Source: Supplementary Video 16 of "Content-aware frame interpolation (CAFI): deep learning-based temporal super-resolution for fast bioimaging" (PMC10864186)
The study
The authors adapt two deep learning networks, Zooming SlowMo (ZS) and DAIN, to predict missing images between recorded ones, and compare them with frame duplication (NONE) and bilinear blending (BIL).

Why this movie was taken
It tests interpolation in both time and depth (tzCAFI, 2x) on a 4D confocal recording. Live human SH-SY5Y cells carry FLCS1, a fluorescent copper(I) probe that labels lysosomes. The stated protocol is a Leica SP5, 63x objective, 30-plane stacks at 40 time points over 20 min (about 30 s per stack). The data were thinned twofold in time and in z, then refilled; both networks were pretrained on ordinary video. After a title card there are five panels, two above three; one label reads DAIN, the others are probably the original recording, NONE, BIL and ZS, but this layout is not confirmed. Each panel has a clock, probably min:s, reading 09:00 at the end. Successive images may step through depth as well as time. Scale bars 8 µm.

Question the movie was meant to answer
How do the refilled images from each method compare with the original recording?

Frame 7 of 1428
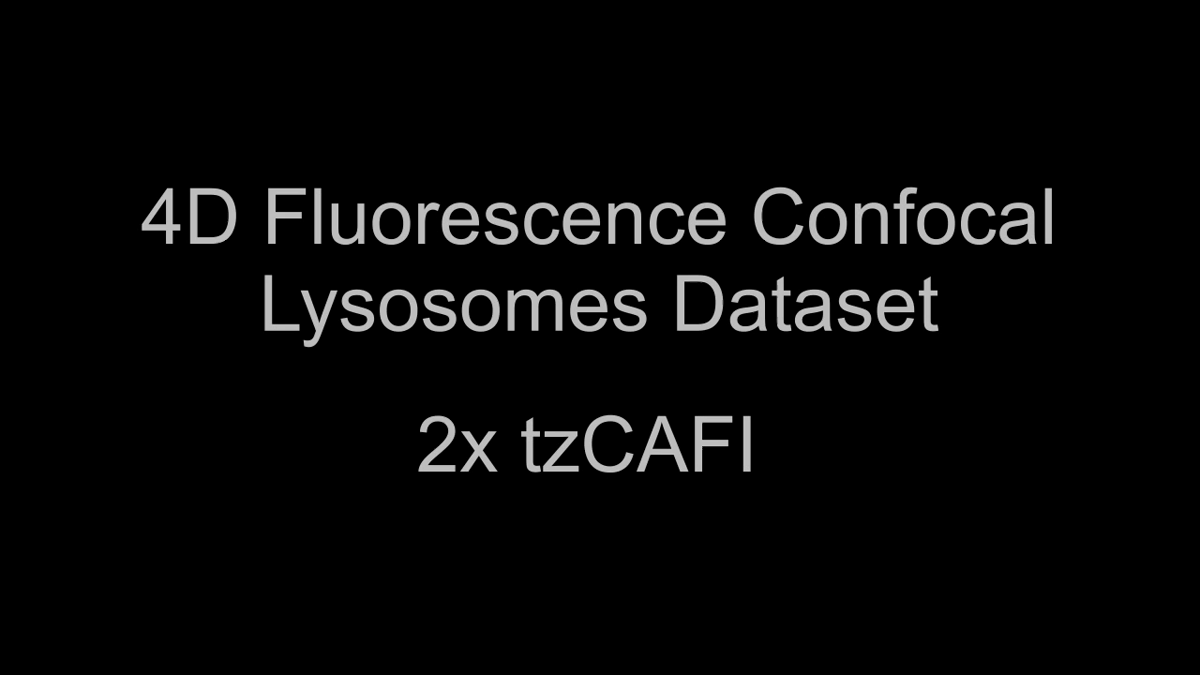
The system is the lysosome population of living human SH-SY5Y neuroblastoma cells, reported by FLCS1, a copper(I) probe that labels these organelles. Lysosomes are acidic compartments, kept so by the V-ATPase proton pump, where hydrolases break down material delivered by endocytosis and autophagy. Work in other cells shows that they also help store and export copper, so FLCS1 brightness may depend on copper(I) and probe loading as well as lysosome number.

In mammalian cells generally, kinesins carry lysosomes outward along microtubules and dynein carries them toward the nucleus, in bursts of up to about a micrometre per second broken by pauses and confined jiggling. A motor-driven lysosome could therefore cross several micrometres between stacks about 30 s apart, and twofold thinning doubles that gap. Because many lysosomes are under a micrometre across, one may also appear in only a few planes. The test is whether interpolation can restore the missing positions in time and depth; paused lysosomes should be easier than fast runners or those lying mainly in a dropped plane.

No cells are visible yet: the frame is a title card naming the 4D confocal lysosome dataset and 2x tzCAFI, so the lysosomes' starting arrangement, motion and copper signal remain unknown.

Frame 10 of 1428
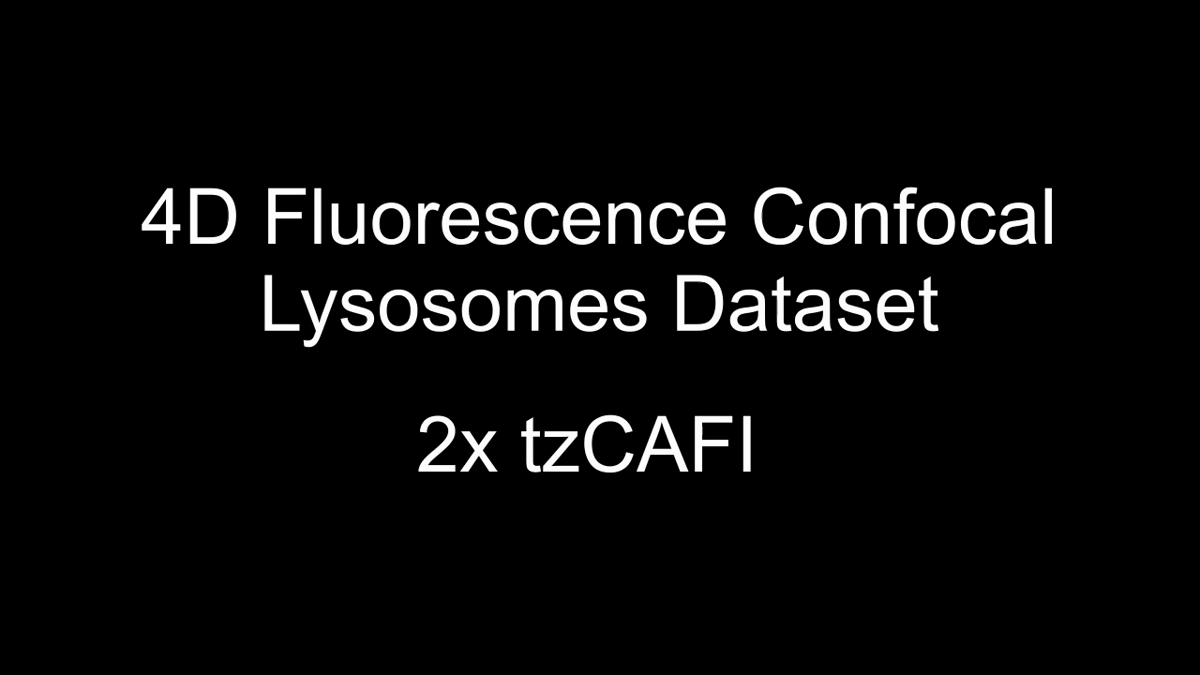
The SH-SY5Y cells and their lysosomes are still out of view, so this interval says nothing about lysosome movement, number or copper(I) signal. Only the title card has brightened as it fades in; that change is not FLCS1 fluorescence, and no experimental time can be assigned to it.

When the cells appear, the first thing to establish is how their lysosomes are arranged, because a cluster beside the nucleus and a scatter toward the cell edge would reflect different balances of inward and outward transport. A lysosome that then vanishes from one image to the next need not have moved or lost its copper(I) signal: if the movie steps through depth, the focal plane may simply have left it. Comparing the same plane at successive time points would be needed to separate transport from that optical sectioning.

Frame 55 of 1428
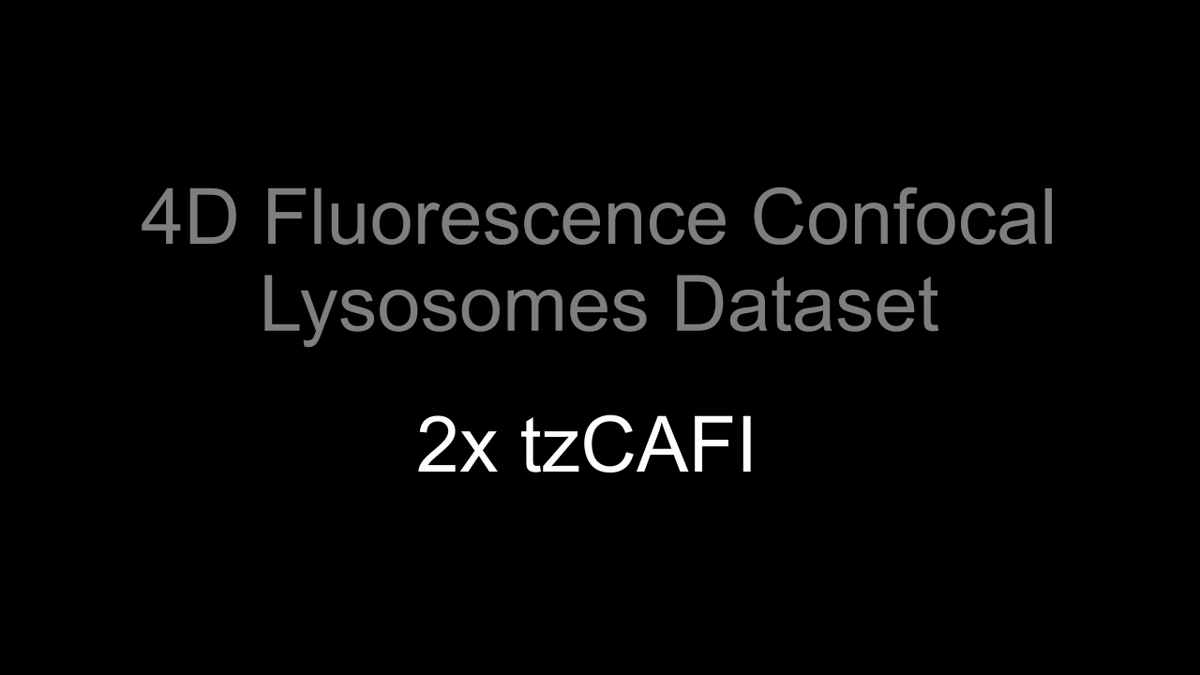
The SH-SY5Y cells have still not appeared, so this interval shows nothing about how their lysosomes are placed, moving or loaded with copper(I). Only the title card has changed: the dataset name has dimmed while "2x tzCAFI" stays bright, which is no loss of FLCS1 signal.

The test named there matters for the biology because lysosomes move in three dimensions. In other cells, microtubules can carry them up and over the nucleus as well as outward along the thin cell margin, so one organelle can change both position and plane between stacks. A method that refills time and depth together must therefore infer a path that may slant through the cell. It has no knowledge of the microtubule track or the motor, so any smooth path it draws between two recorded positions would be a guess, and pauses or reversals in between could be lost.

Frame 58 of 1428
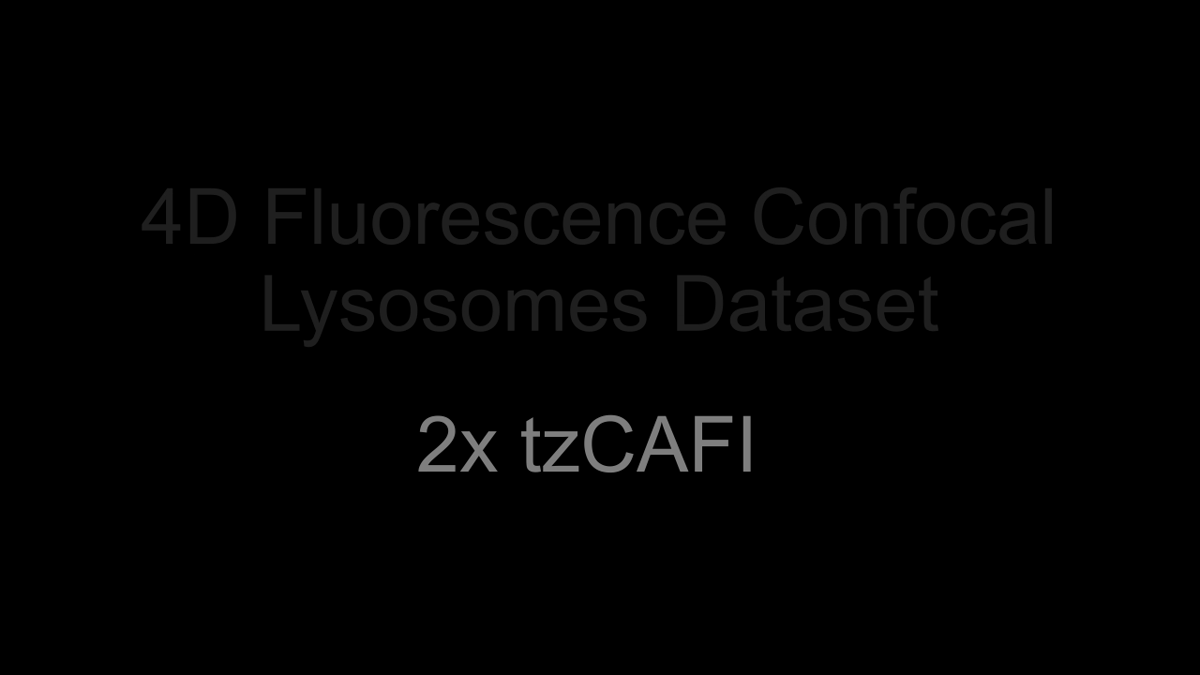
The SH-SY5Y cells are still out of view, so their lysosomes' arrangement, transport and FLCS1 signal remain unknown. The whole title card is now fading, the dataset name ahead of "2x tzCAFI", and this is not bleaching of the probe or loss of copper(I).

Once the lysosomes appear, changes in their brightness will need the same care. A real fall in copper(I) within one lysosome should dim it through all its planes over successive stacks, whereas a lysosome leaving focus should dim in one plane and stay bright in a neighbouring one. Photobleaching would probably dim most lysosomes together, although a cell-wide change in copper(I) or probe loading could look similar.

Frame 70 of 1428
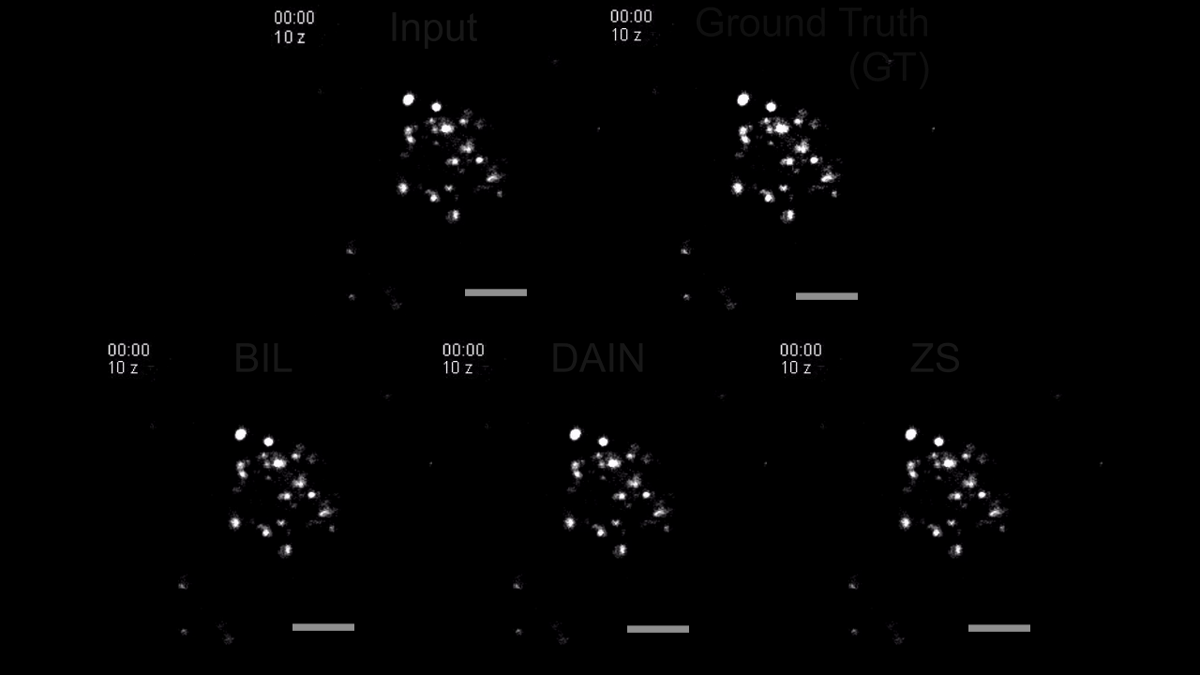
The SH-SY5Y lysosomes are now in view, at 00:00 in the plane marked 10 z. About two dozen FLCS1-positive bodies crowd into an area roughly 14 by 17 µm, probably one cell's soma, since neither membrane nor nucleus is labelled. They lie around a darker patch a few micrometres wide that may be part of the nucleus, although lysosome-poor cytoplasm would look the same. A few faint ones lie outside the group, perhaps in a process or a neighbouring cell.

The two brightest, at the edge of the group, are compact and over a micrometre across. They may be large or copper(I)-rich lysosomes, or tight clusters, but they look saturated, so their brightness cannot rank copper content. Dimmer, ragged ones may lie partly out of focus or move during the scan.

The panels are Input, Ground Truth, BIL, DAIN and ZS. All show essentially the same lysosomes, so this is probably a retained recorded plane and does not yet test interpolation.

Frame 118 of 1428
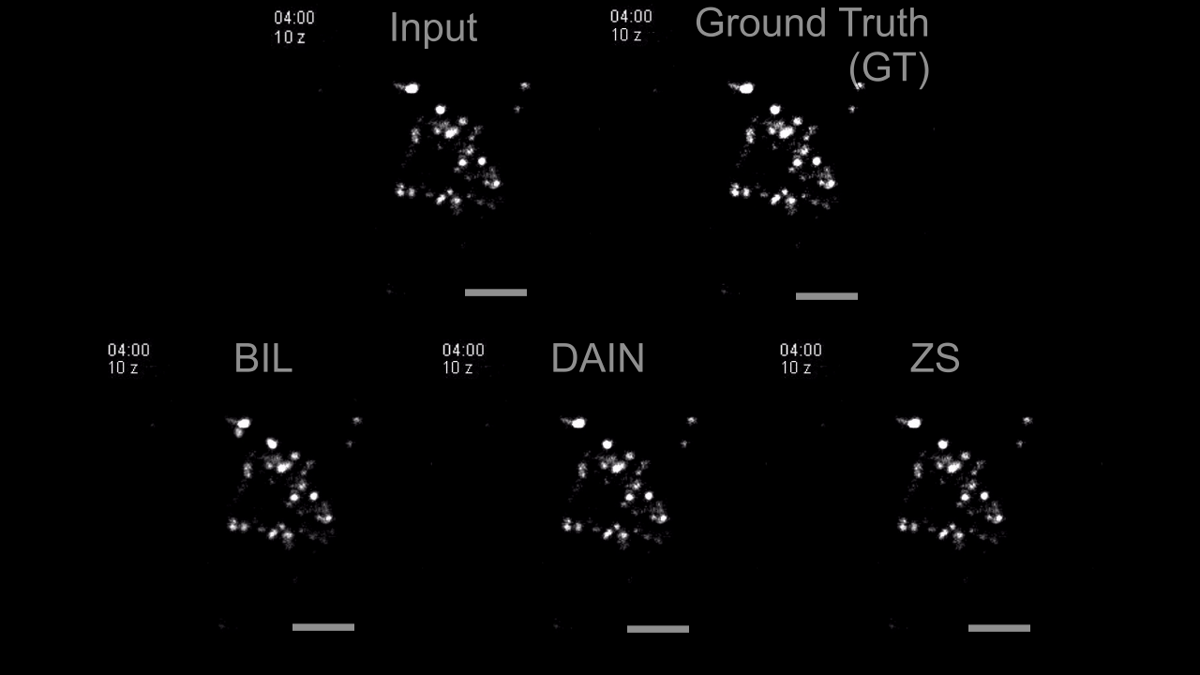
The soma's lysosomes rearrange modestly over four minutes while the cluster stays in place. With the plane held at 10 z, images now advance through time only. The lysosome-poor patch persists and becomes better outlined as neighbours line its lower border, which strengthens the case for the nucleus but does not prove it.

The brightest body stays nearly still until about 03:00. By 04:00 it lies roughly 1.5 µm farther out and has a short tail, while its bright neighbour moves much less. That fits a paused lysosome caught by a microtubule motor, though two separating lysosomes or movement during the scan could also produce the tail. Outlying bodies on one side brighten and then disappear, and two appear on the other. They may have been transported or crossed the focal plane; neither implies copper loss or gain.

At 04:00 BIL keeps a second, fainter spot near the brightest lysosome's earlier position. Ground Truth lacks it, as do DAIN and ZS, so it is probably a blending ghost and not another organelle.

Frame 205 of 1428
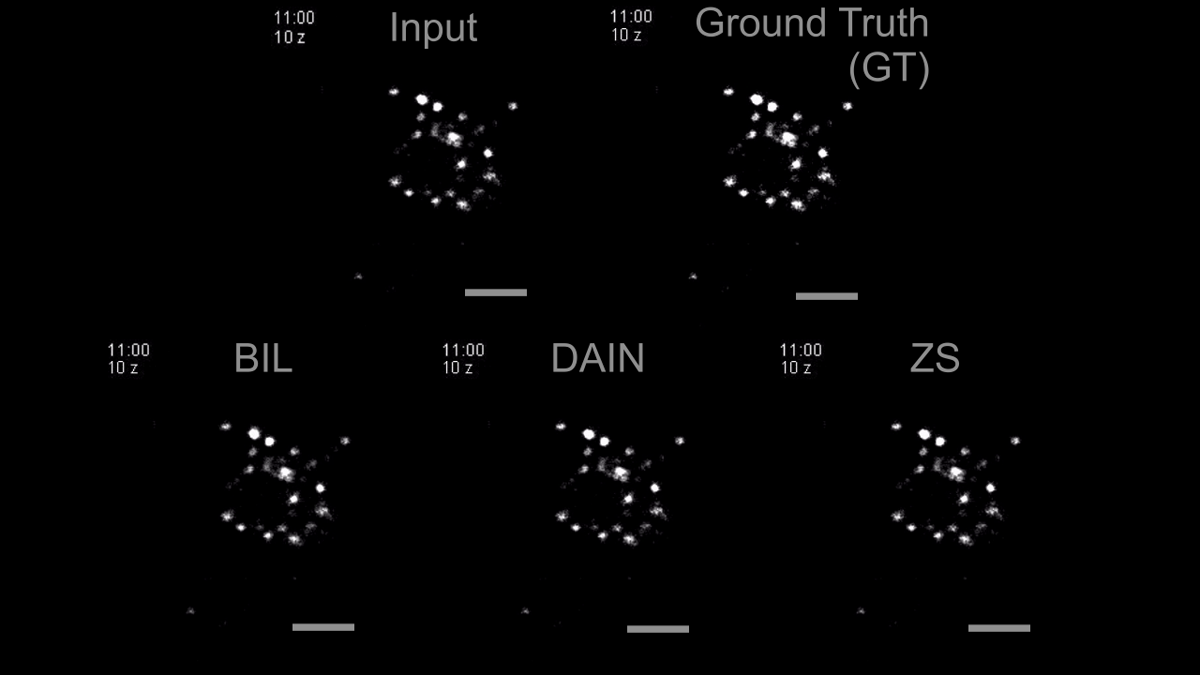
The brightest lysosome reverses course: its outward excursion ends and it returns toward the soma. Its gap from the bright neighbour stays near 4.6 µm from 04:00 to 06:00, then falls to about 2 µm by 11:00. It closes fastest between 07:00 and 08:00, by roughly 1 µm, while the neighbour hardly moves. In other cells lysosomes often carry kinesin and dynein together, so a change in the dominant motor probably explains the reversal, though drifting cytoplasm or a retracting process could also pull it back.

A smaller body lies on its outer side from 07:00, near where the tail was at 04:00. The tail was therefore more likely a second lysosome than motion blur.

Lysosomes now line a gap about 7 µm wide almost all round, further supporting a nucleus. An outlying body only jiggles by about a micrometre, as if tethered or confined. General dimming is not evident, so bleaching or copper(I) loss need not be invoked. At 11:00 all panels agree, giving little discrimination between methods.

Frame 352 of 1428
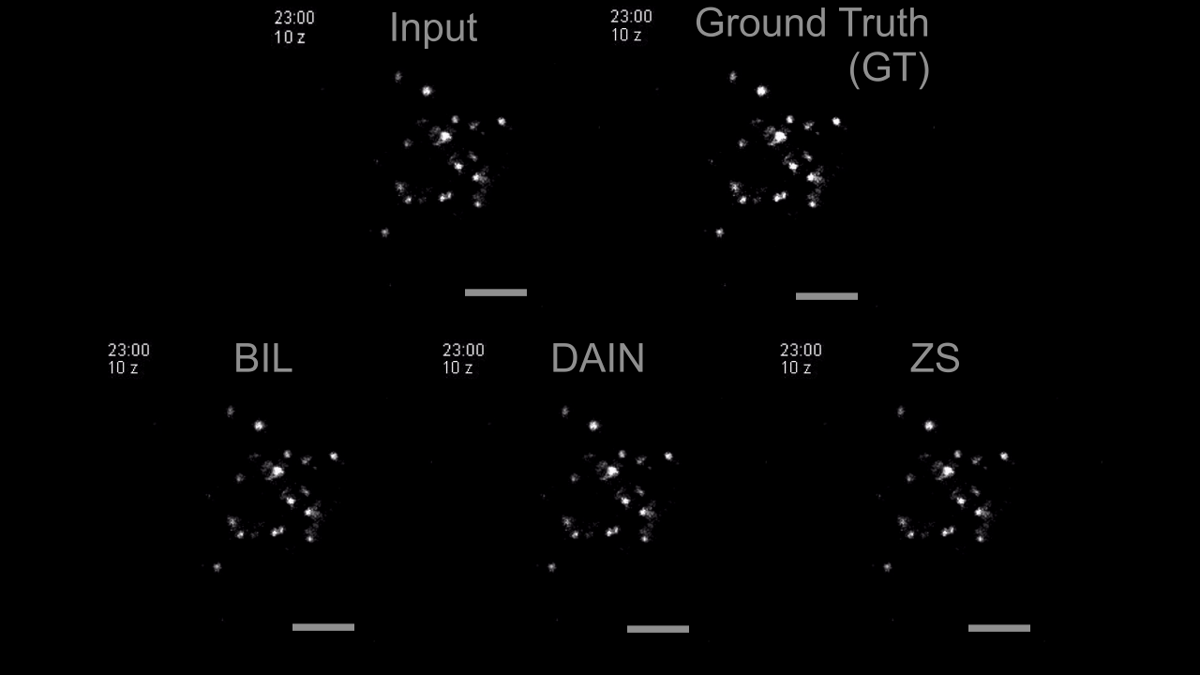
The lysosomes keep redistributing outward and inward while the perinuclear cluster holds its place. The two brightest part again: their gap widens from about 2 µm to nearly 4 µm by 17:00, as the brightest moves outward and its neighbour inward. These opposite paths argue against whole-cell drift and for separate motor-driven transport. The neighbour then dims and is indistinct by 21:00, perhaps having left the plane.

A body at the cluster's edge at 17:00 is matched at 19:00 by one about 3 µm farther out, possibly the same lysosome moving outward. Half a minute later a body lies about 2 µm back toward the soma, and none is left there by 21:30. Another then appears lower on the same side and is still there at 23:00. Along the gap's lower border, two lysosomes stay about 1 µm apart from 15:00, as if tethered, without visibly fusing.

Fewer, dimmer lysosomes remain in plane by 23:00, with total signal down to about 60% of its level at 11:00. Focal drift or bleaching may explain this; copper(I) loss is unproven. All panels still agree.

Two recorded stacks pass per clock minute, matching the 30 s spacing, so the clock probably does read minutes and seconds and the series outlasts the stated 20 min.

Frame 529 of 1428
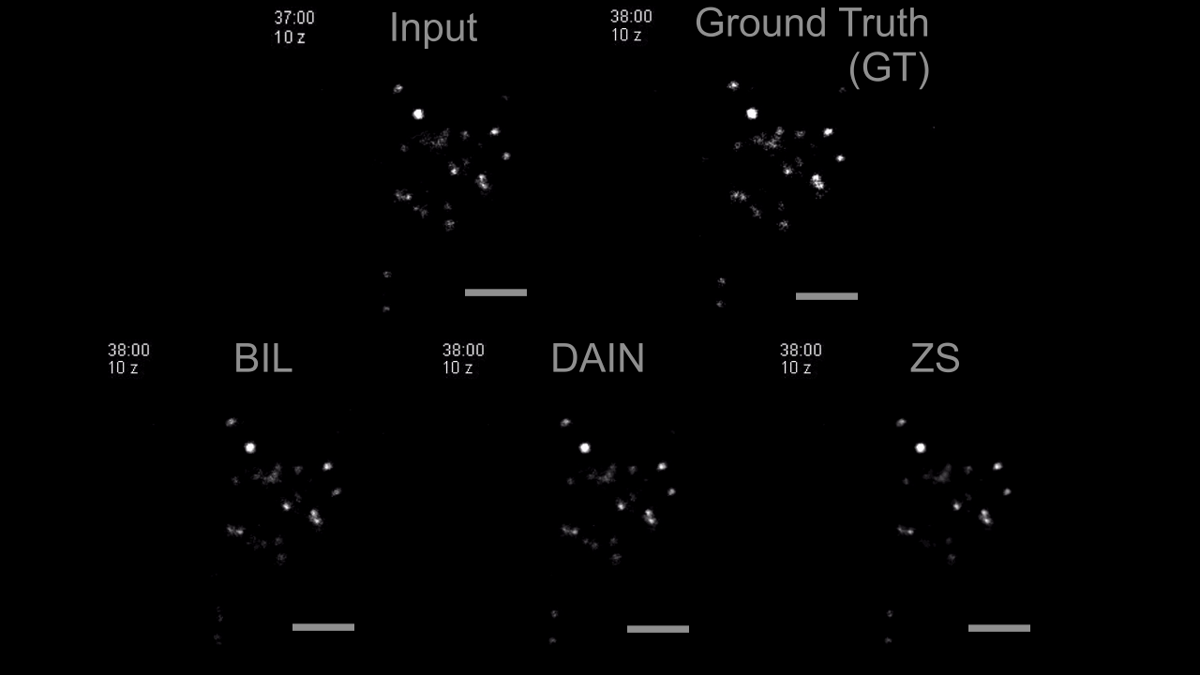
Lysosome traffic now extends well beyond the soma, probably along a process. The outlying body below the cluster stays put until 33:30, then runs about 5 µm outward by 35:00, at up to roughly 0.1 µm/s between stacks, while a second body enters view more than 7 µm farther out. Their gap closes to roughly 4.5 µm at 37:00 and 3 µm in the next stack, mainly because the outer one approaches. Their shared line suggests motor transport on a neurite's microtubules, although their identity between stacks is unproven.

The brightest lysosome jumps about 2 µm back toward the soma between 24:00 and 25:30 while the rest of the soma shifts only about 0.1 µm, so it moved by itself. Its later inward creep of under 1 µm is largely shared by the soma, so cell or stage drift probably explains much of it. It dims sharply at 31:30 and recovers by 32:30, as expected for a lysosome bobbing through the plane.

Most other soma lysosomes dim slowly. Bleaching or focal drift fits; the brightest persists, but its saturation could hide bleaching.

At 38:00 Input still shows 37:00, making this a real test. DAIN and ZS place the distal pair close to Ground Truth; BIL smears it into faint ghosts. ZS also loses faint perinuclear bodies.

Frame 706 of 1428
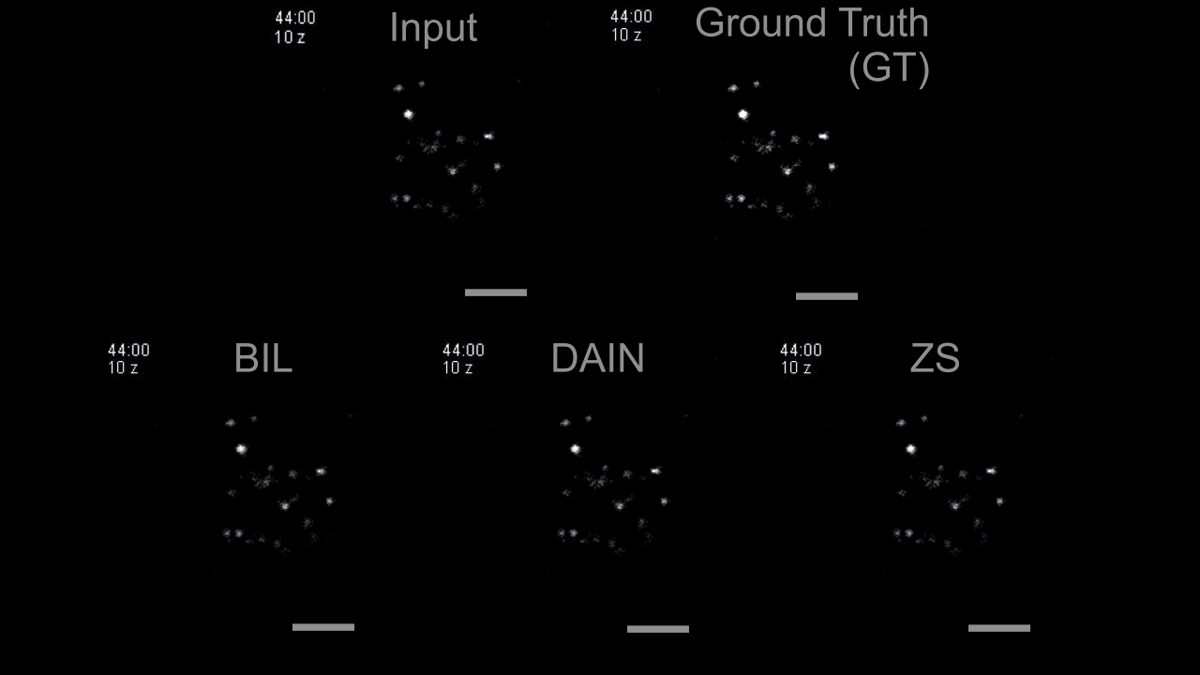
In clock order, the soma's lysosomes mostly hold position while nearly all of them dim: those that can be matched fall to about 60% of their brightness between 38:00 and 47:00. The current frame reads 44:00 after the clock had reached 48:00, because playback has turned back through the same images; the brightest lysosome's stronger signal here precedes its dimming and is no recovery. It moves about 1.8 µm sideways from 38:00 to 47:00, with a small backstep, but the soma shifts almost 1 µm the same way, so only about 1 µm is its own, perhaps short motor pulls or confined jiggling.

The bright pair beside the putative nucleus fades by 42:00, and the distal neurite bodies, still visible at 43:00, are gone by 44:00. So widely shared a decline fits bleaching or slow focal drift better than lysosomes leaving the plane one by one, although a body reappearing near the pair by 47:00 probably did cross it. Copper(I) loss is not needed to explain it.

At 45:00, where Input repeats the 44:00 image, BIL and DAIN keep most faint lysosomes while ZS loses about a quarter of the signal; at 44:00 all panels agree. Two stacks per clock minute through 48:00 fit a 30 s interval, so the recording runs past the stated 40 time points.

